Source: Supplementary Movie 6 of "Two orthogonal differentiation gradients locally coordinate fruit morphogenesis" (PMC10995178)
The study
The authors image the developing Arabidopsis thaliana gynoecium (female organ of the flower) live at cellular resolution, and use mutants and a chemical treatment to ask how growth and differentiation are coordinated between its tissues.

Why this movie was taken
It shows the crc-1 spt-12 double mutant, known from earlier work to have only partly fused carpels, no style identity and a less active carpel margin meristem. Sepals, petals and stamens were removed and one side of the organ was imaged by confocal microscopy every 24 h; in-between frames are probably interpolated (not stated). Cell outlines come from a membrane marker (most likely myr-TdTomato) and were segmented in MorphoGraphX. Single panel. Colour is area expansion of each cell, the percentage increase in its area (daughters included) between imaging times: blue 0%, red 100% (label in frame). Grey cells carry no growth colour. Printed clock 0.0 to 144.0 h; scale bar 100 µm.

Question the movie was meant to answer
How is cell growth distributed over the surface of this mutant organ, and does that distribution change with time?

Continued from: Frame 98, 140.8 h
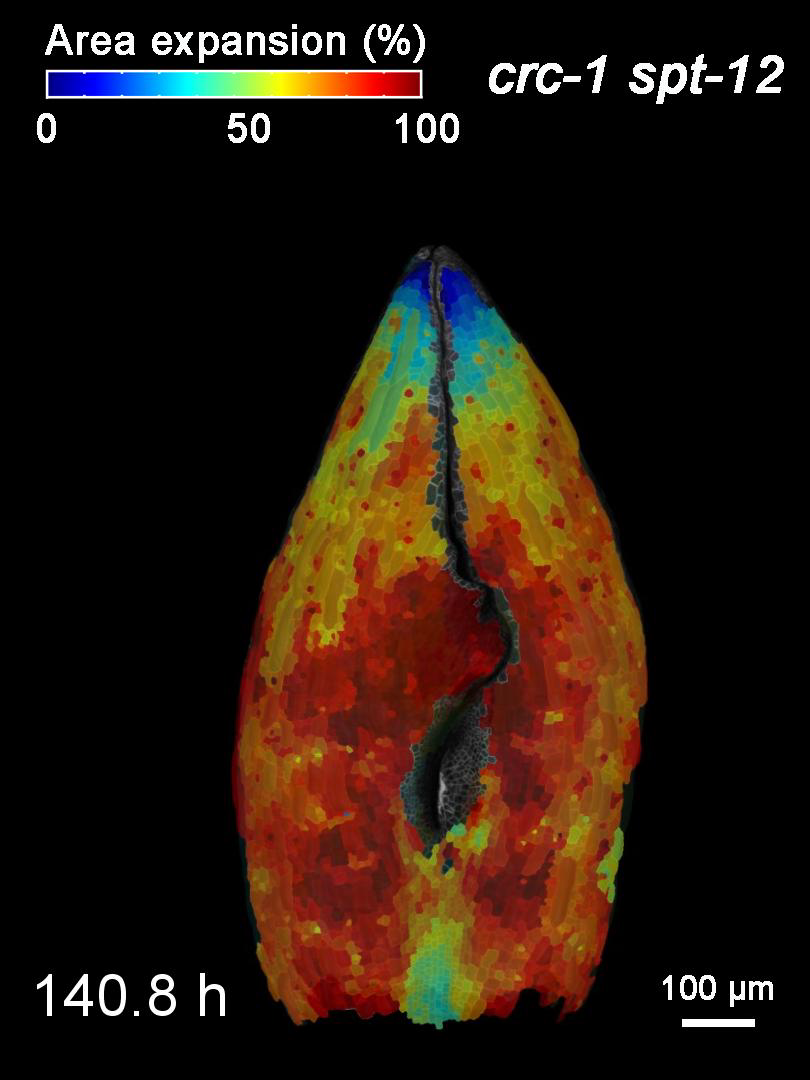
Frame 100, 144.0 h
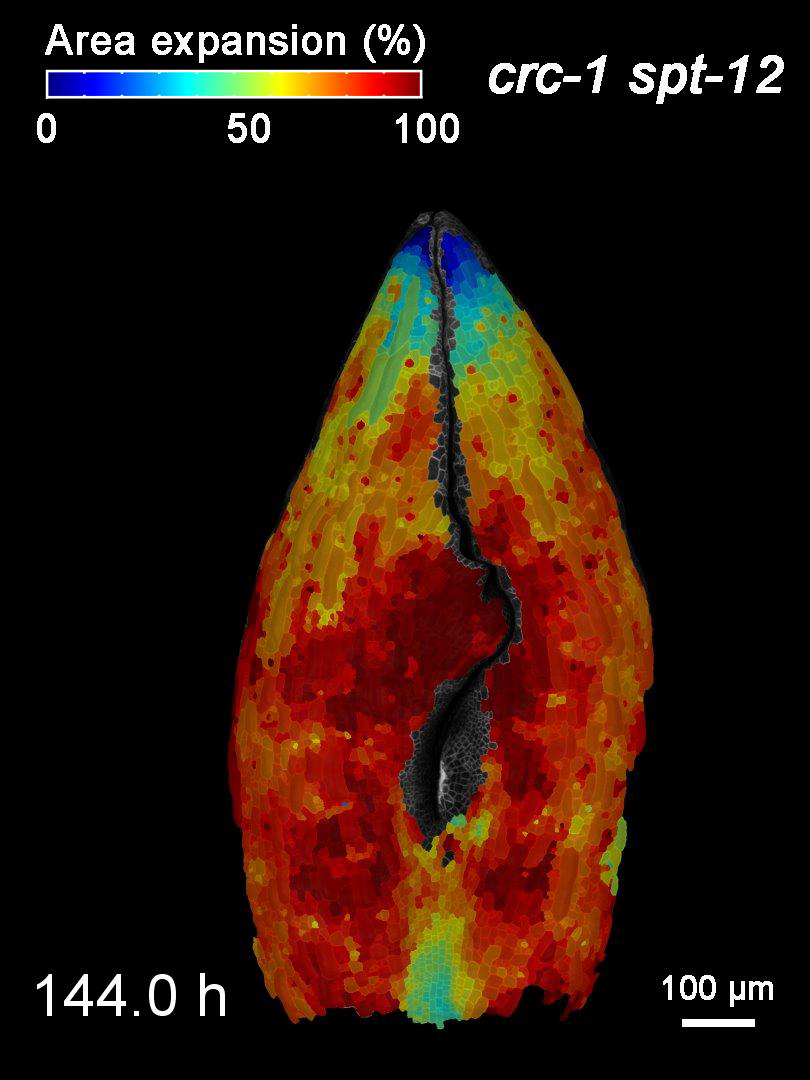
The mutant ovary ends the series growing fast below an almost inactive apex. It lengthens from about 1,070 to 1,120 µm but widens only from about 570 to 585 µm, so axial yielding still dominates. The growth pattern holds: most lower and middle walls sit at 80-100%, the upper walls are intermediate, the tips stay below about 15% and the medial base at about 40-55%. Growth distribution therefore does change with time, and an apical gradient can form without normal style identity.

This last map has no later image to refer to, so it must summarise 120-144 h. That agrees with shape: between those imaging points the stretch from cleft floor to tip lengthens about 1.5-fold, against 1.3-fold the day before, so wall growth recovered soon after 120 h.

On one unmeasured tip a round pair of cells meeting at a central slit resembles a finished stoma, while isolated small, fast cells lie farther down. This would suit differentiation that is most advanced at the apex, though identity is a guess.

The lobed margin, still near 100%, presses against the opposite carpel, but the upper slit and lower cleft persist: six days of enlargement bring the margins together without visible complete fusion.

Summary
The gynoecium enlarges as its epidermal cells expand, probably by turgor-driven wall yielding accompanied by division. Its visible surface grows from about 155 to 1,120 µm long over 144 h, although the cropped, later extended base makes this approximate. The same map is held at 0 and 24 h and the last map has no later image, so each later map summarises the preceding 24 h, and I date events that way. From 0 to 24 h the walls beside the cleft grow fastest, and from 24 to 48 h the flanks catch up. From 48 to 72 h the tips slow sharply. The walls fall to about 65-75% per day by 72-96 h and 40-60% by 96-120 h, then return to 80-100% from 120 to 144 h, when elongation dominates. The extreme tips end below about 15%, and the medial base lags its neighbours throughout. Small-celled tissue rises from the cleft floor from about 48 h; one margin forms a fast-growing lobe that presses on the opposite carpel. The carpels approach but do not visibly seal, consistent with the base-only fusion known for this double mutant (PMC6019494).

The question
The movie answers this clearly for the measured epidermis, but only partly for the organ. Growth is uneven and its distribution changes. It is first highest in the walls flanking the cleft (0.0 h), then extends to the flanks (35.2 h). An apical gradient with slow tips is established by about 72 h and clear at 97.6 h. Wall growth is lower in the map reached at 120 h, except at the cleft margins, and high again across the lower and middle ovary at 144.0 h, beneath slow tips. The study's wild-type movie suggests which features are normal. Wild type also has a slow medial band, where the replum forms, running up most of the organ; the mutant's slow base may be its remnant below the cleft. In wild type, a band just below the apical rim stays among the fastest tissue until about 216 h, when the organ is near 1.9 mm, and is nearly still by 264 h. The mutant apex is already slow at 0.45-0.6 mm, so prolonged growth of the style region seems to be what is lost. This rests on one organ per genotype. Saturation hides differences above 100%, and the tip edges, much of the cleft lining and far side are unmeasured. Interpolation blurs timing.

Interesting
The ovary walls slow and then recover, while the tips do not. Tissue landmarks show the same sequence: the stretch from cleft floor to tip lengthens 1.3-fold from 96 to 120 h and 1.5-fold from 120 to 144 h. Wild-type valves also dip at 120 h and recover by 144 h, more mildly, so a temporary response to dissection and imaging is at least as likely as a switch into axial elongation. I am confident of the dip, unsure of its cause. Replicates and organs imaged only at 96, 120 and 144 h would separate these.

A lobe on one margin stays near 100% while the walls dip. It could be residual margin meristem making placenta- or ovule-like tissue, or simply a margin buckling outward. I am fairly sure of its persistent growth and unsure of its identity. Placenta and ovule reporters, with optical sections, would test it.

Small, round cells scattered in the upper walls outpace their neighbours at 144.0 h, and one tip carries a pair of cells resembling a stoma. They may be stages of the stomatal lineage, more advanced toward the apex. In the wild-type movies, late divisions persist mainly in scattered valve cells, and small valve spots outpace their neighbours at 264 h, as expected of such a lineage. Confidence is moderate for the pattern, low for identity; tracking these cells with SPEECHLESS or MUTE reporters would test it.

